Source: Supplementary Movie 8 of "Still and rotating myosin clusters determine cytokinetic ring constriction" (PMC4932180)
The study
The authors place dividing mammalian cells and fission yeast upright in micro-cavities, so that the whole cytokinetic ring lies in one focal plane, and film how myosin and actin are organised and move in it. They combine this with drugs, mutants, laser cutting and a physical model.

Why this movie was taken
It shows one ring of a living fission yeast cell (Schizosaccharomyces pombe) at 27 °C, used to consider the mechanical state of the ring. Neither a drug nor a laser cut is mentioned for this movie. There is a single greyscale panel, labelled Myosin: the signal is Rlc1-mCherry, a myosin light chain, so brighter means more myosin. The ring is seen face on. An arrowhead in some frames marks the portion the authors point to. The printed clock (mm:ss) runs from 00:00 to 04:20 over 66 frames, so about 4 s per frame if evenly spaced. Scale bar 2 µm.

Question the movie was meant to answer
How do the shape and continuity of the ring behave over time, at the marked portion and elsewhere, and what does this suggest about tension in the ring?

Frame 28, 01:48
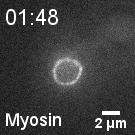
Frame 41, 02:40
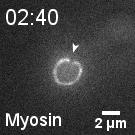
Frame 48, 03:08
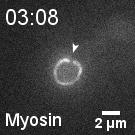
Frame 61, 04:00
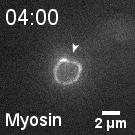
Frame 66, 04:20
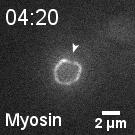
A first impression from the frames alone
The dense end compacts and backs away from the gap while the thin link grows longer. Seen: at 02:40-03:08 the dense end is an elongated arc whose brightest part lies close to the gap. From about 03:20, and clearly at 03:56-04:20, it is a compact spot whose peak sits, by eye, about 0.3 µm farther along the ring from the gap. Weak myosin on a straight inward path occupies the space it left. The notes call the gap arrested and the link a repair. Inference: the end may instead still be contracting slowly, at roughly 0.2 µm per minute, far slower than elastic recoil, and paying out or stretching a thin strand behind it. The link's fading at 04:04-04:12 would then be motors drawn toward the cluster rather than failed healing. Ring closure, noise and selective recruitment at the far side of the patch could mimic part of the shift.

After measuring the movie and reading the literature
Myosin clump beside a ring break shifts slightly
In the one dividing yeast cell filmed with a break in its ring, the brightest myosin beside the break ends up about 0.3 µm farther back while the break stays in place, and the film cannot tell slow contraction from ordinary rearrangement of myosin.

One broken ring, in one cell and one channel, cannot show whether its end contracts. The tests that would decide it, a bleached mark in the dense end, an actin channel and a second broken ring, are not available here; 0 of 3 other yeast movies opened shows a break.

The first reader saw the bright end beside the gap compact and back away while a thin link lengthened. The second half does not hold up. The gap minimum stays at 66-68°, the inward dent does not deepen, and weak length has no trend. Only a high threshold shows growth, mostly because the opposite flank dims.

The first half is real in a limited sense. The block-averaged peak goes from 91° to 105°, about 0.35 µm farther from the gap, also with one fixed centre. But two early humps become one between them, and the arc's centroid moves only about 0.04 µm. The gap-side edge holds until about frame 58, then retreats roughly 0.2 µm; I have no valid null for that.

How unusual is it? Peaks shift by 0.3 µm or more over the same interval in 26% of 19 cases before the event and 44% of 25 in Movie 4; these windows overlap. Narrowing of this size occurs in 16% of windows elsewhere, but narrowing this steady in only 2.6%.

I favour ordinary rearrangement (about 60%) over slow contraction (about 27%). With equalised brightness, loss near the gap matches gain behind it, which suits compaction; in raw units gain is seven times loss. The paper reports a myosin cluster lifetime of 24 s and travel of 0.52 µm, which makes a peak shift poor evidence of material motion. Against my reading, FRAP recovery is only partial, Myp2 is said to turn over little, and clusters are followed for 124 s in Supplementary Fig. 9. A persisting, slowly moving clump is therefore possible.

The sturdier fact is the build-up itself. A 70° arc on one side rose from 25% to 35% of ring signal as the break opened, more than any of 400 overlapping windows away from it (maximum 6 points). Another arc lost 9 points meanwhile, so the cause is open.

The authors report the detached, fluctuating ends and infer no contractility; I found no tracking of the ends or mention of enrichment. The nearest paper opened, PMC9618044, describes aggregation, severing and merging in S. japonicus ghosts. What remains new is one instance in an intact S. pombe cell.

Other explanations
1. Slow contraction of the dense end (the reader's reading), about 27%. For: after equalising total signal the near-gap loss (-129, 72-96°) matches the gain (+146, 96-150°), with constant arc share in 41-66; steady narrowing and a largely non-recovering myosin pool. Against: raw gain 396 far exceeds raw loss 57; centroid moves 0.04 µm; edge moves only in about the last 32 s; the link does not lengthen robustly and the other flank dims too. Normalised matching is not proof of conservation.
2. Recruitment at 96-128° as the sole cause, about 10%. For: raw signal rises 54 to 78 and 52 to 64. Against: signal elsewhere also rises, so focus may contribute.
3. Focus or tilt change as main cause, about 3%: total signal rises about 15% and other arcs change; it would not readily shift an edge (inference).
4. Closure, drift, fit centre: rejected.
5. Noise: rejected for block peak and narrowing, not for link length.
6. Clipping: isolated pixels at 255, too few to move edges (inference).

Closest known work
NEAREST, passages read: PMC9618044. S. japonicus cell ghosts without turnover: myosin II merges into aggregates; segments detach, shorten and sever (16 of 27 rings), and puncta in the severed segment merge with the anchored one; shortening is modelled as zero-tension reeling by myosin. Same: myosin building up beside a severed stretch, slow shortening. Differs: ghosts, other species, no turnover. Left as new: a one-sided build-up at a spontaneous break in 1 intact S. pombe ring.
PMC5584170 (passages read): Rlc1 clustering with ring breakage in ghosts (38.6%). Differs: isolated rings.
PMC5077295 (passages read): bundles expelled from contracting rings, ring sometimes seeming to disintegrate at the release site. Differs: no tracking of a myosin-rich end.
PMC12132425 (passages read): fraying and collapse in pmo25 mutants. Differs: mutant.
PMC5166501 (contractile-ring gap repair): not readable.

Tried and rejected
- Per-frame argmax of the peak: jumps between humps, no trend (rho 0.20, p 0.33); block averages used.
- Closure or centre error: rejected.
- Link lengthening: several thresholds, not robust.
- Synthetic 15° translation: detected by the edge measure (76.9 to 86.1°).
- Null for the edge retreat: invalid, 10 cases.
- Nulls for arc share and narrowing: run; overlapping windows, one ring.
- First Movie 4 polar fit was mis-centred on the scale bar and discarded; refitted. That movie is smoothed and its scale was read roughly, so it is weak support.
- Movies 3 and 5 viewed only.
- The supplied kymograph line crosses the clock digits, not the ring.

